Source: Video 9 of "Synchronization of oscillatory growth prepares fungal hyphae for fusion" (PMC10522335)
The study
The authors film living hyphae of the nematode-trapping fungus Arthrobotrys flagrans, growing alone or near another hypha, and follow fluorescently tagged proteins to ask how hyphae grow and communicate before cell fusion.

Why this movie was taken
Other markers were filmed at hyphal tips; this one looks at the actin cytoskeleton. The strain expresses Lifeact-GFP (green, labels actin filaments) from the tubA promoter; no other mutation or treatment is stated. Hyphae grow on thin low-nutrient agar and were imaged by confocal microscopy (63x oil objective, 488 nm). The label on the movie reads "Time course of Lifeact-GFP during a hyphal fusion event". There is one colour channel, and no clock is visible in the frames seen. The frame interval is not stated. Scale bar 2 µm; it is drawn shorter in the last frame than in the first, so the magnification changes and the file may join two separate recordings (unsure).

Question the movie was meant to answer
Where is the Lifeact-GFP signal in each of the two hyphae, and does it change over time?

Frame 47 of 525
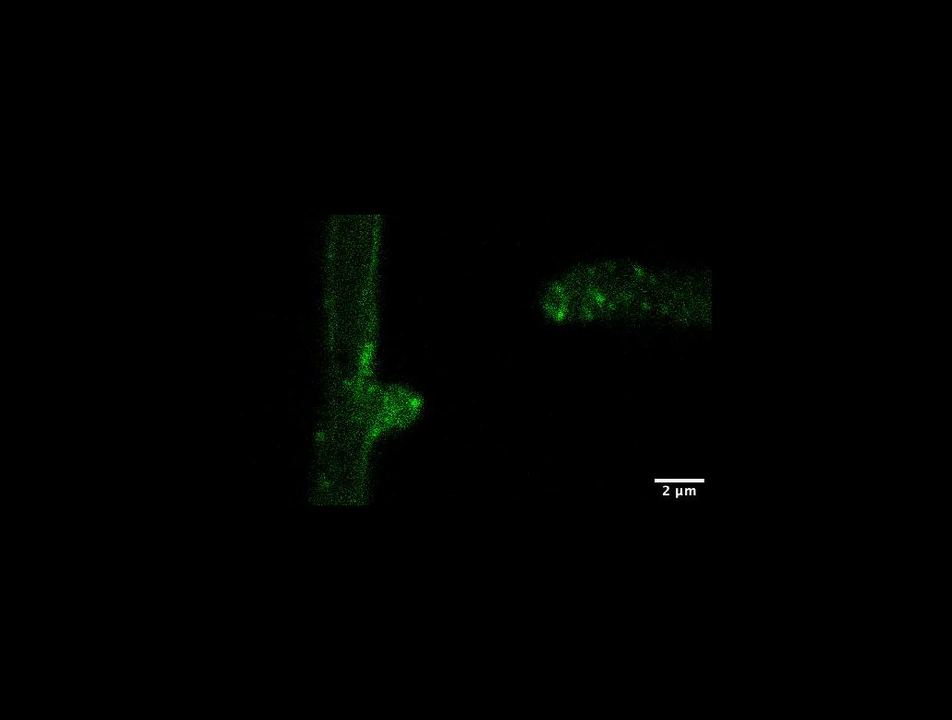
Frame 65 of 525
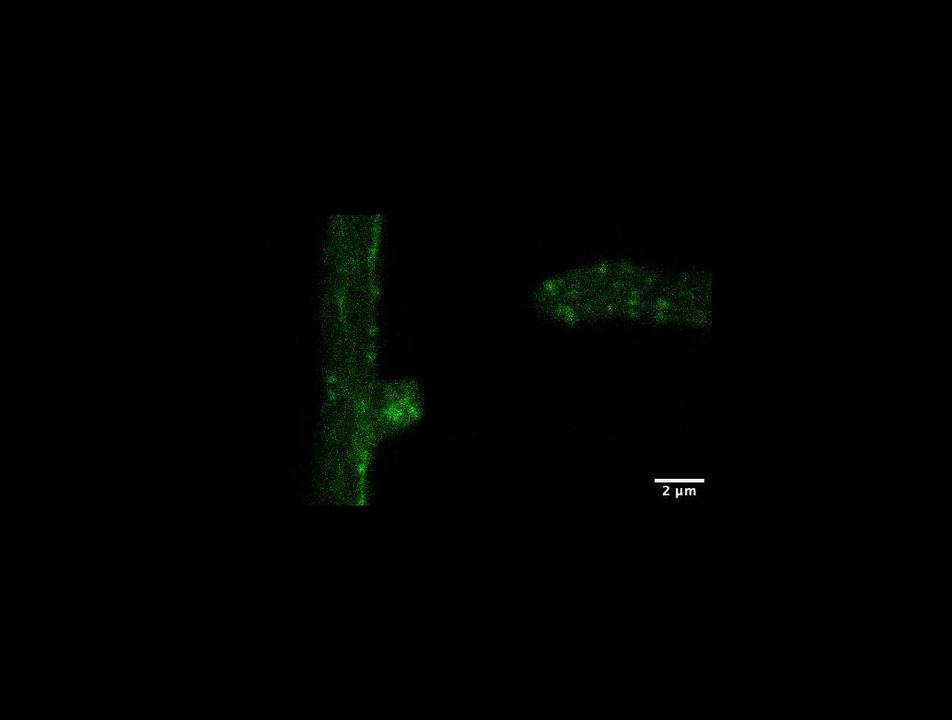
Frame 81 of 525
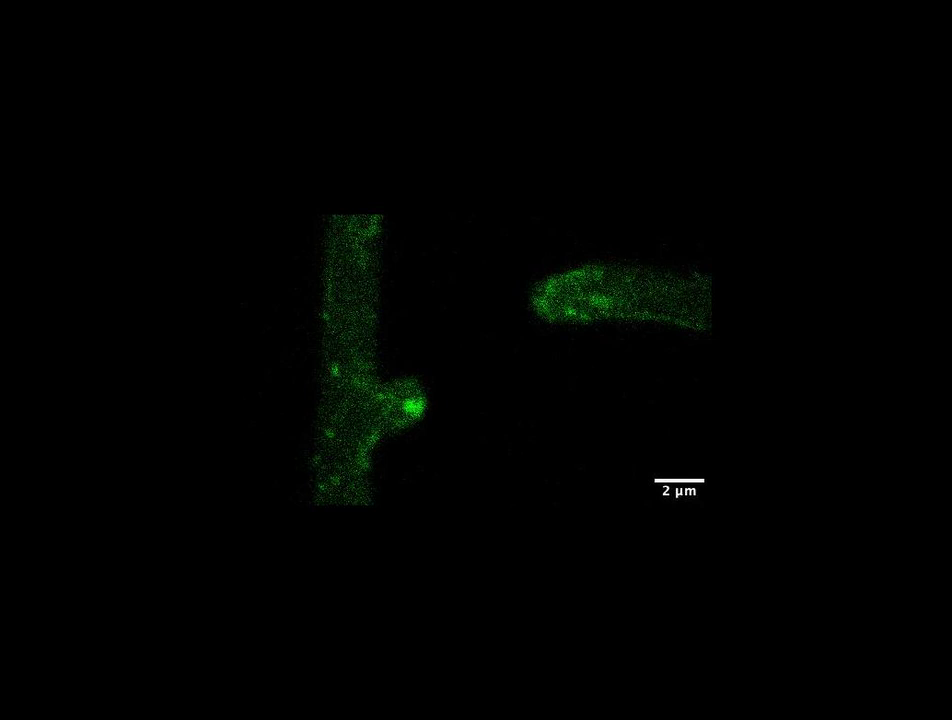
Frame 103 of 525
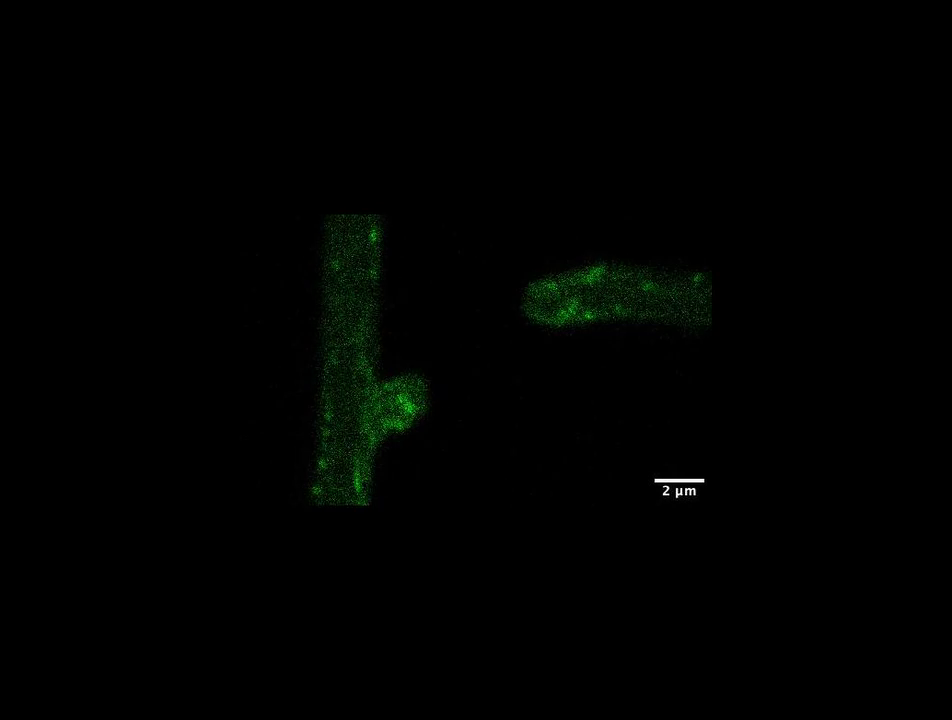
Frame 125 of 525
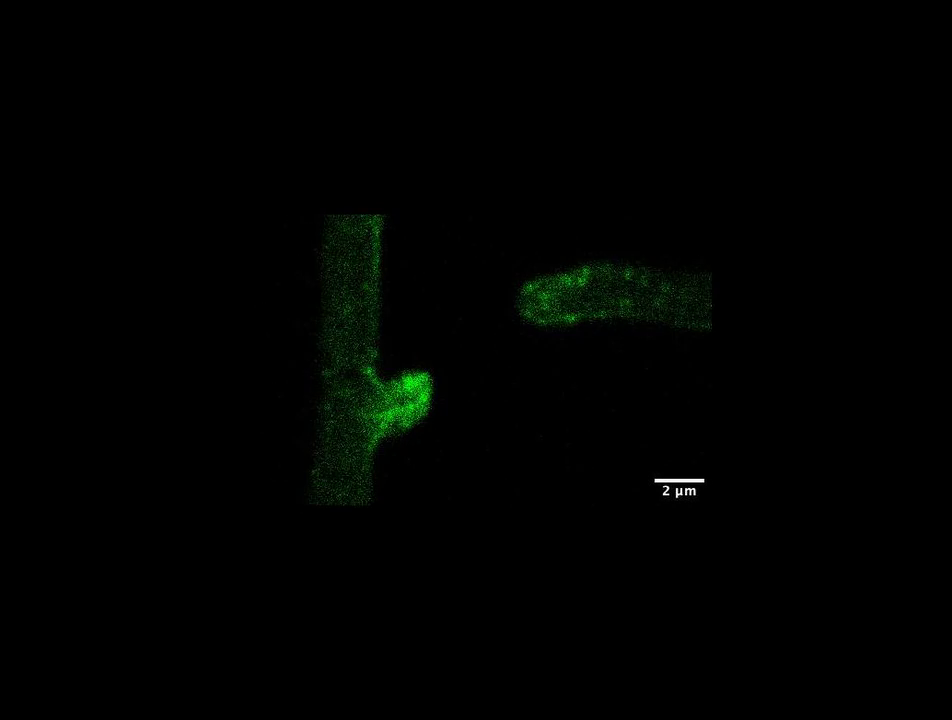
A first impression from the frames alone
The two actin rhythms keep a nearly fixed half-cycle offset, as if phase-locked. From the peak frames in the notes, bulge maxima (57, 125, 200, 270, 342, 406, 466) are 60-75 frames apart, and each facing maximum (87, 159, 234, 300, 369, 444) follows the preceding bulge maximum by about 27-38 frames. Independent pulses would be expected to drift relative to one another over six cycles. A stable offset, already present when the tips are about 5 µm apart, suggests coupling at a distance. Only after contact does the following bulge maximum come early, about 22 frames after the facing one. Caveat: the facing maxima are small and each recorded image spans about 3.7 frames, so the offsets are coarse.

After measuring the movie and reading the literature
Two approaching fungal tips pulse actin in turn
In one filmed pair of fungal hyphae, actin brightened at one tip roughly half a cycle after the other for five cycles before contact; the source paper already plots this alternation, and statistical tests on this single pair do not show that the tips are locked together.

A bulge on one hypha of Arthrobotrys flagrans and the tip of another hypha approach and fuse. The first reader reported that their actin maxima keep a nearly fixed half-cycle offset and proposed coupling at a distance.

The tests against chance come first, because they do not establish locking. Over the whole pre-contact record of this one pair, surrogate p is 0.16-0.24 for anti-correlation and 0.51-0.74 for phase locking, and circular shifts give 0.17-0.26. No tip was perturbed, so cause is untested.

The timing itself is real. Automatic peak calling recovers the reader's seven bulge and six facing maxima within about seven frames, with three cap sizes. In 5 of 5 pre-contact cycles the facing maximum follows the bulge by 0.34-0.48 of a cycle (mean 0.43, SD 0.06). Five-minute windows are all negative, from 5.3 to 1.9 um apart. Early arrival of the bulge after contact rests on one weak cycle.

Measurements against coupling are substantial. Non-tip signal also moves with the rhythm: stalk and shaft fall when the bulge rises, contrary to my first impression by eye. Dividing by shaft cuts r from -0.53 to -0.23, and dividing by stalk removes it. A frame-wise display effect is not excluded, but stalk and shaft hardly correlate with each other, total intensity rises with the bulge, and the five pre-contact facing peaks survive division by shaft, so shifts of actin within each cell fit better. Two independent clocks of similar period could also hold this offset: 39% of simulated runs if periods are identical with 6% jitter, 6-12% if they vary by 10-20%. 'Expected to drift' is too strong.

Support is indirect: this pair is more anti-correlated than 99% of mismatched tips, in overlapping pairings that mix markers, and 2 of 3 other measured pairs are negative, none significantly; video 5 is positive overall. I put true coupling at about 70%.

The source paper already makes the point. Figure 3-figure supplement 2b plots this pair's two alternating actin traces; its text reports anti-phase growth, and its model and scheme show anti-phase before contact. Alternation of other proteins before fusion is known in Neurospora. What is added is a number for the offset, its scatter, the distance, and a warning that one pair cannot exclude chance. Pooling the authors' ten Lifeact hyphae, or perturbing one tip, would settle it.

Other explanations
(1) Independent rhythms of similar period that began about half a cycle apart, ~20%. Simulated independent oscillators show offsets this stable in 39% of runs (7% with an offset this near half) if periods are identical and jitter is 6%; 6-12% and 1-2% with period spread of 10-20% between hyphae and the same jitter. 'Would be expected to drift' is therefore too strong. (2) Frame-wise scaling, bleach correction or another display effect that dims everything else when the bulge brightens, ~9%. For: stalk and shaft are anti-correlated with the bulge (r = -0.60, -0.42) and positively with the facing tip (0.45, 0.43); normalising weakens the effect; the authors state ratio bleach correction for a ChsB panel, though not for Lifeact. Against: stalk and shaft barely correlate with each other (0.10; 0.03 for their dim percentiles), where a common scale factor should move both; total intensity rises with the bulge (r = 0.77) rather than being held constant; dim shaft cytoplasm is unrelated to the bulge (-0.07). A cell-by-cell reading fits better: stalk actin falls as bulge actin rises, and shaft follows its own tip, but this is inference. (3) Focus or laser drift, ~1%: would move tips together.

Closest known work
PMC10522335 (opened): same pair, same traces, same conclusion; only a phase statistic is missing. PMC13075794 (opened, passages): Neurospora SO in exact anti-phase between germlings before contact, EOP-1 oscillating also in lone cells; other markers, about 4-min alternation, no actin in passages returned. PMC4238974 (opened, passages): HAM-5/MAK-2 alternate between homing and receptive Neurospora hyphae before fusion, co-oscillate after; other marker, slower. PMC4860496 (not opened, abstract only): Lifeact and actin cables in Aspergillus. What is left as new: only the measured offset, its scatter and the gap for this pair.

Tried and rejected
My earlier statement that shaft and stalk show no matching rhythm, judged by eye from a check, was wrong: measured correlations are substantial, which prompted the normalisation test. Early bulge-tip tracking sat on the stalk and was redone. Automatic gap tracking failed with missing values in videos 10, 5 and late video 11 R-GECO; those whole-record r and p values were discarded and fixed-path regions used, which weaken video 11 (R-GECO windows +0.07 to -0.61, against -0.50 to -0.78 tracked). The late positive ChsB r in a check is the contact stage. The jump near frame 501 is minor encoding change, not a splice; the scale-bar change is the enlarged title image. Saturation is negligible (47 pixels).

